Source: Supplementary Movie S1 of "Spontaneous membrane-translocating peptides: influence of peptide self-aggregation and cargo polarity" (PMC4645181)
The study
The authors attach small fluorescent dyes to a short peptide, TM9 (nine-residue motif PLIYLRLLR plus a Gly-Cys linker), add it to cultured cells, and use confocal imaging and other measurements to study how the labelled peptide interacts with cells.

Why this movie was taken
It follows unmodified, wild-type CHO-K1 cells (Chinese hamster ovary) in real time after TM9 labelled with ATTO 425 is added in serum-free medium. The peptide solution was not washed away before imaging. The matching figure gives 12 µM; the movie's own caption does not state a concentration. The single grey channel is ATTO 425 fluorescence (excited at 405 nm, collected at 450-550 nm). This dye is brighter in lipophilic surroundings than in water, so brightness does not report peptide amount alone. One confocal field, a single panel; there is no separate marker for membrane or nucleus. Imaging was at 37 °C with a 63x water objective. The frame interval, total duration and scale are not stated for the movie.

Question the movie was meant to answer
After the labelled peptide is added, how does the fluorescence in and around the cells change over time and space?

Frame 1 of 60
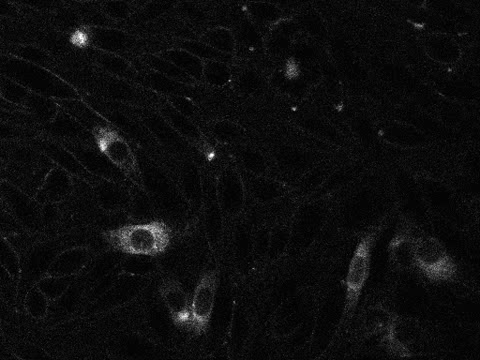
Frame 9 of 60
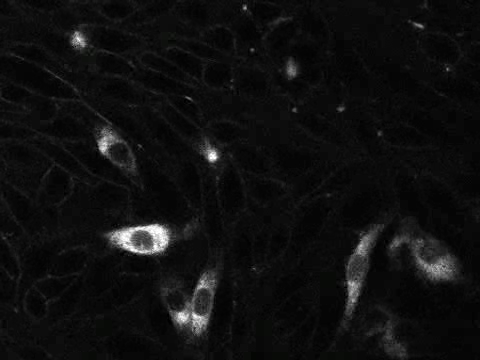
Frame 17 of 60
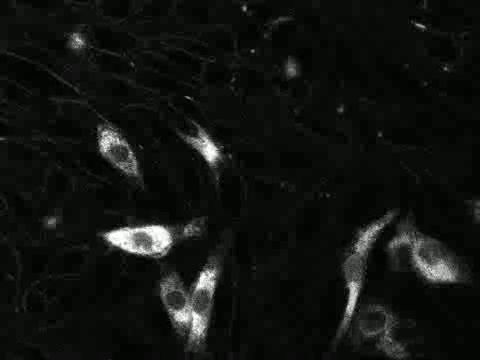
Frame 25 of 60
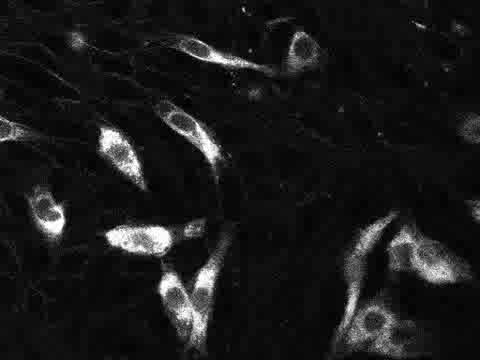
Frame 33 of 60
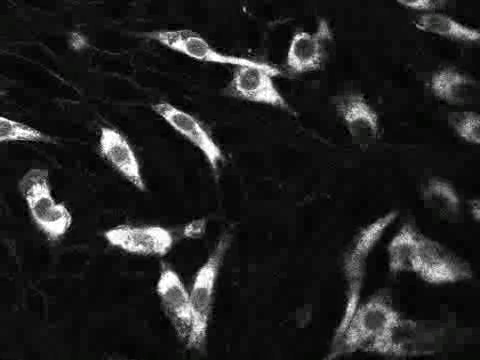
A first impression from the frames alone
All-or-none, staggered peptide loading in a shared bath. Seen: a few cells are labelled at frame 1. Others stay dark for tens of frames, then go from dark to strongly labelled within about 5 to 20 frames. Most outlined cells never load. Long-term dim intermediates are uncommon. Inference: each cell has its own threshold for a cooperative membrane breach, followed by rapid partitioning of dye into internal membranes, rather than all cells taking peptide up slowly. Membrane potential, lipid composition, cell-cycle stage or 405 nm light damage could each set the threshold. ATTO 425 brightens in lipid, which could exaggerate the switch-like look.

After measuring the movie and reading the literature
Peptide floods cells one by one, locally
In one filmed field, cells sharing a bath of fluorescent peptide stay dark for very different times and then fill, in most measured cells from one part outward; the paper already reports this local entry, and what is added is mainly the timing between cells, while its cause was not tested.

What could not be tested comes first. There is no leak dye, voltage or cell-cycle marker and no unscanned field, so breach, threshold and light damage remain open. Compression erases dim detail after frame 8, so slow uptake in apparently dark cells cannot be excluded.

What is seen: in this one field, 23 of 29 segmented regions were dark at the first frame and began filling anywhere from frame 10 to 47. In 19 of 23, filling took at most 20 frames, as the first reader said. Timing showed no relation to position or to already filled neighbours (p=0.32), though 23 cells would miss a weak effect. Drift and clipping are too small to cause it.

'All-or-none' is too strong. In 15 of 23 regions brightness spreads outward from the first bright part; in 8 it does not clearly do so. Leaving out regions with an early bright patch, it is 12 of 16. I did not run a random-origin null. In the clearest cell the near end reaches half brightness at frame 12 and the far end at frame 31. Final levels differ about twofold, and the loaded area is still rising when filming stops at 31%, so 'never load' means 'not yet'.

The best explanation is local entry at one or a few sites, followed by spread and binding. The paper says this: nucleation zones, a distance-dependent lag and about half the cells affected. A threshold for each cell is only one reading; random nucleation fits as well. Onsets cluster in frames 21-30, which a simple constant-rate process would not favour.

Of two comparison movies, GAG-deficient cells show no jumps by a measurement that detects them here, but that movie is dimmer, so the test is weaker than it looks. In chondroitinase-treated cells most rise slowly, yet two cells jump to saturation in about 2-4 frames, one from a corner. The paper calls this movie homogeneous without lag. The larger cell was already rising before its jump, and compression may exaggerate the step. Two cells in one movie, possibly damaged or incompletely digested, do not overturn the paper's claim.

Local entry then filling is known elsewhere, for example histatin-5 in Candida and nona-arginine in bacteria. What is left as new is modest: a timing distribution between cells, no detected neighbour effect, and two residual abrupt fillers. Figures 1, 3 and 4 were viewed; the supplementary PDF was unavailable. The decisive test is uncompressed imaging with an impermeant dye, inside and outside the scanned field.

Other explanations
1) Cell-intrinsic threshold (voltage, lipid, cycle): ~35% as a main contributor to timing; no marker; early dark-cell brightness does not separate later loaders from non-loaders (6 vs 8 cells). 
2) Membrane damage or dying cells: ~25% for some cells, more for the two abrupt fillers in Movie S3, one of whose nuclei also brightens. The paper's WST-8 assay is bulk and read 24 h later, so it cannot exclude a minority; Fig. S2 not available. 
3) 405 nm light-driven entry: ~10%; untested here. Some cells were loaded by frame 1, and the paper reports diffuse entry after 20 min incubation before imaging. 
4) Neighbour-to-neighbour spread: ~5%; shuffle test negative, though with 23 cells a weak effect would be missed. 
5) Dye brightening, display and codec thresholding: ~15% as the creator of the switch look; they certainly sharpen it. The PgsA movie, same kind of file, stays gradual, but is dimmer. 
6) Drift or focus: unlikely; drift about 1 px; focus was judged by eye only.

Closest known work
Nearest: PMC4645181 (source, opened in full): same movie, local entry, sudden start, partial cell fraction. Left as new: the onset distribution for 23 regions, the negative neighbour test, and two abruptly filling cells after chondroitinase. 
PMC2568956 (histatin-5, Candida; passages opened): fast entry from a single restricted site with a leak dye; same local breach, but yeast and linked to death. 
PMC11292251 (R9, single E. coli; passages opened): surface plateau, then delayed entry as the membrane leaks; bacteria. 
PMC8639150 (passages opened): direct entry often from specific areas (citing Duchardt 2007, Ziegler 2005, Hirose 2012, Wallbrecher 2017), voltage-dependent; cationic peptides. 
PMC7794472 (passages opened): local membrane phase change model; no per-cell timing in those passages. 
PMC3103903 (passages opened): review, concentration thresholds. 
PMC11371239 (abstract only): peptide delivery with membrane damage. 
Searches (19-21, 26-29, 33, 37) returned no per-cell onset distribution for TM9 or TP2; closed-access papers were not searchable.

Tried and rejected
Neighbour contact or field position setting onset: none found. Frame-1 specks as triggers: 7 of 23 within 8 px, 5 by construction, and the speck list contains loaded-cell texture. Slow rise in dark cells: untestable after frame 8. Counting dark outlines for a loaded fraction: abandoned, outlines incomplete. Fast-jump area is larger in Movie S3 than S1 (6.3% vs 2.0%), but S3 frames appear longer and include floating bodies, so not used. Movie S3 body at x35,y165 appears in one frame with a halo and is treated as floating. Watershed merged or split some touching cells: counts are regions.

